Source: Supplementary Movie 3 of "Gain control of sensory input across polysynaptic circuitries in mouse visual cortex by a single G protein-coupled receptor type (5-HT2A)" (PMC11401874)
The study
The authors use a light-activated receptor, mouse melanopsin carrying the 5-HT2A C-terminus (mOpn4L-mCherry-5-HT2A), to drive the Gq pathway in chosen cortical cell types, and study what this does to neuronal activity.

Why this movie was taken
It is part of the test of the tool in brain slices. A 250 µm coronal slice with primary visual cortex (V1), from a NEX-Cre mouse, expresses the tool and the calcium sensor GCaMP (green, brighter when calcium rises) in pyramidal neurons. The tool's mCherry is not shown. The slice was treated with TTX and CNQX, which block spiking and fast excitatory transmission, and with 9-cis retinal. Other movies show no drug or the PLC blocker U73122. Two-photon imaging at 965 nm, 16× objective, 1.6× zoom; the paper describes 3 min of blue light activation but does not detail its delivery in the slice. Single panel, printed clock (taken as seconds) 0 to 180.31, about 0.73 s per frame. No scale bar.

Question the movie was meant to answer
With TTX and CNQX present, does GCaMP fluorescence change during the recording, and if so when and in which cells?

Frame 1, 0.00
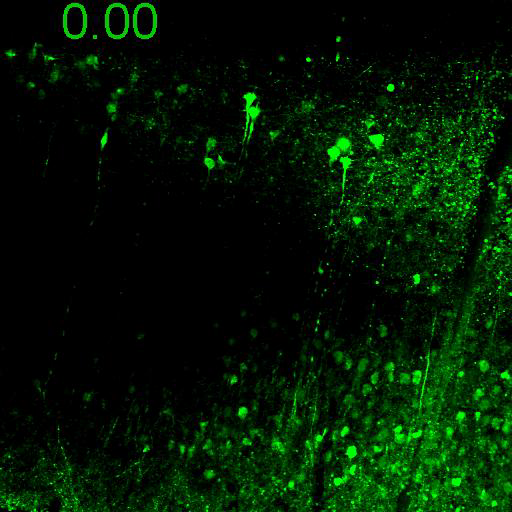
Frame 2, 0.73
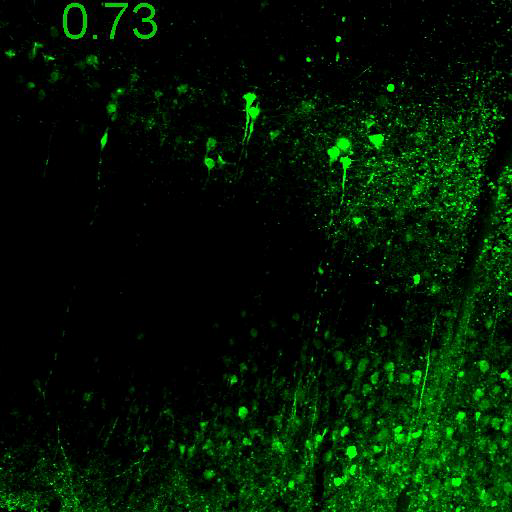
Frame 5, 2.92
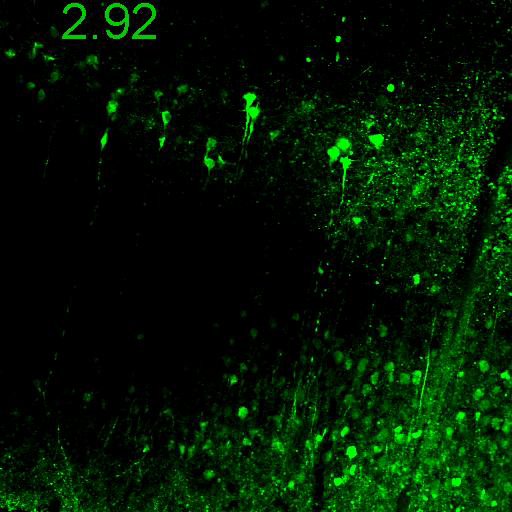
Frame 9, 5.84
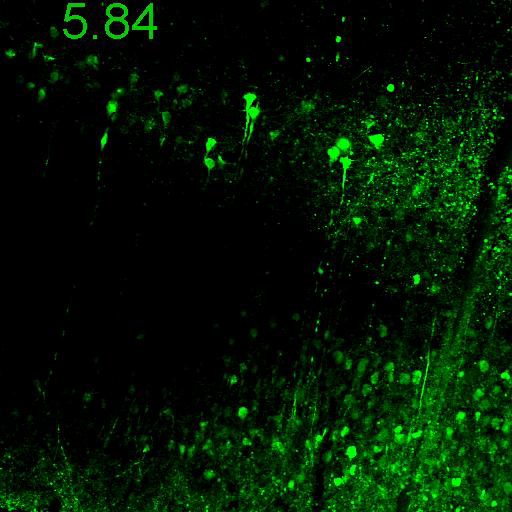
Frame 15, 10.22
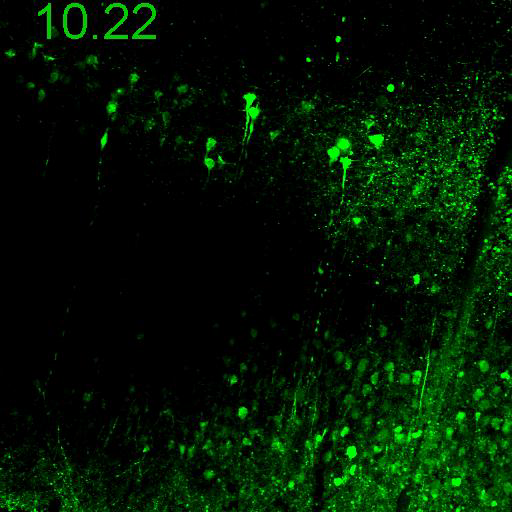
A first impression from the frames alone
About ten neurons start calcium rises within the first 9 s, then starts become rare. Seen: several faint somata rise almost together at 2.92 s, others follow by 4–5 s and a small soma by 8.8 s. Later starts are few. Inference: recording starts are not random with respect to the cells, so something tied to the start may trigger them: blue light already on, the imaging laser activating the melanopsin tool, or start-up stimulation by scanning. Different delays from cell to cell fit IP3 building up to a threshold, and the later quiet would fit desensitisation. Chance clustering of spontaneous events remains possible in one slice.

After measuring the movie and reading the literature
Neurons light up as soon as recording starts
In one brain slice silenced with TTX and CNQX and carrying a light-activated receptor, about a dozen of some 46 soma-like spots brighten within nine seconds of the start of imaging, an early response that the source paper already reports and plots as the receptor's response to light.

The neurons in this slice cannot fire sodium spikes or use fast glutamate transmission, yet 14 of 46 soma-like spots in the sparse upper band brighten within the first ten seconds or so. The same rule finds 0 to 3 in later windows, apart from a synchronous event at about 142 s. In thirteen hand-listed cells, one of them very faint, onsets run from 2.2 to 8 s. The field is stable and its mean is falling, so this is not focus, motion or a brightness step. The observation is right, but 'starts become rare' ignores the 142 s event, which hits 9 of 46 spots, six of them early responders. Four of the thirteen cells also show a slow, larger second rise.

The tests needed to prove a light trigger cannot be run here: there is no dark baseline, no receptor-negative or no-retinal slice, and no change of laser power or wavelength. What can be compared is the other movies. Early events occur in 13 of 32 detected spots here, 14 of 23 and 29 of 89 in the two no-drug movies, but 3 of 27 with U73122. Keeping synchrony intact, each single movie gives only p about 0.04; the agreement of three carries the weight. Some results go the other way. Two clear early rises remain with U73122, and one soma rises early with all three drugs. The loss is therefore strong but not complete, and there is one movie per condition. Rises of moderate size injected into the three-drug movie were recovered, the smallest were not.

The best reading is that light present from the start activates the melanopsin-based receptor and raises calcium through Gq and PLC. The paper says so itself: cells active in the first 20 s are 'light-activated', and amplitude is taken at 7.2-7.9 s, near the maximum. Figure 1h plots the early peak and its loss with U73122, and Extended Data Fig. 1 shows an example cell and fractions. The finding is in the source paper.

Which light does it is not shown. The slice text says blue light, the HEK-cell figure 965 nm laser, and two-photon light at 900-1000 nm is known to activate melanopsin, so the imaging beam is a plausible but inferred trigger. An IP3 threshold and desensitisation are untested; the second rises and the 142 s event do not suit simple desensitisation. A related tool gives light-evoked calcium in cortical cultures under the same blockers. What is left is onset timing in thirteen cells of one slice. Interest is low.

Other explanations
1) Chance clustering of spontaneous events, about 5%. For: a synchronous event of similar size at 142 s; single-movie rotation tests only p=0.036-0.044. Against: agreement of three movies. 2) Receptor-independent start-of-scan effect (heating, laser stress), about 12%. For: no receptor-negative slice; a few early rises remain with U73122. Against: 3/27 in S4, where other activity continues. 3) Focus, drift, frame repeat or display artefact, under 1%: stable field, falling mean, staggered somata. 4) Run-down, order or field difference instead of a PLC block: not excluded, one movie per condition; S2, from the end of a no-drug time line, still has the cluster, against simple run-down. This would remove the Gq step, not the cluster.

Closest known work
Nearest: PMC11401874 (source, opened): the same early response, averaged and classed by a 20 s window; only the frame-by-frame onset times are left as extra. PMC6376006 (passages opened): a melanopsin-5-HT2A C-terminus tool gives light-evoked calcium rises in cortical neurons in TTX+CNQX, with a U73122 condition; visible light and organotypic cultures. PMC11974792 (passages opened): two-photon 900-1000 nm activates melanopsin, 1100-1200 nm deactivates it; HEK cells and retina. PMC12831606 (passages opened): 920 nm GCaMP imaging light reduces responses of the channelrhodopsin C1V1, consistent with desensitisation; not a GPCR.

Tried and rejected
Frame repeats, drift and global brightness do not explain the cluster. S5 detections at the top edge were rejected as a partly dark first frame. Independent shuffles overstate significance because events are partly synchronous, so whole-movie rotation was added. My earlier wording of 'several' slow second rises was narrowed to four cells by trace, two by the strict rule. A literature search for latency spread of store release in cortical slices gave no close match.

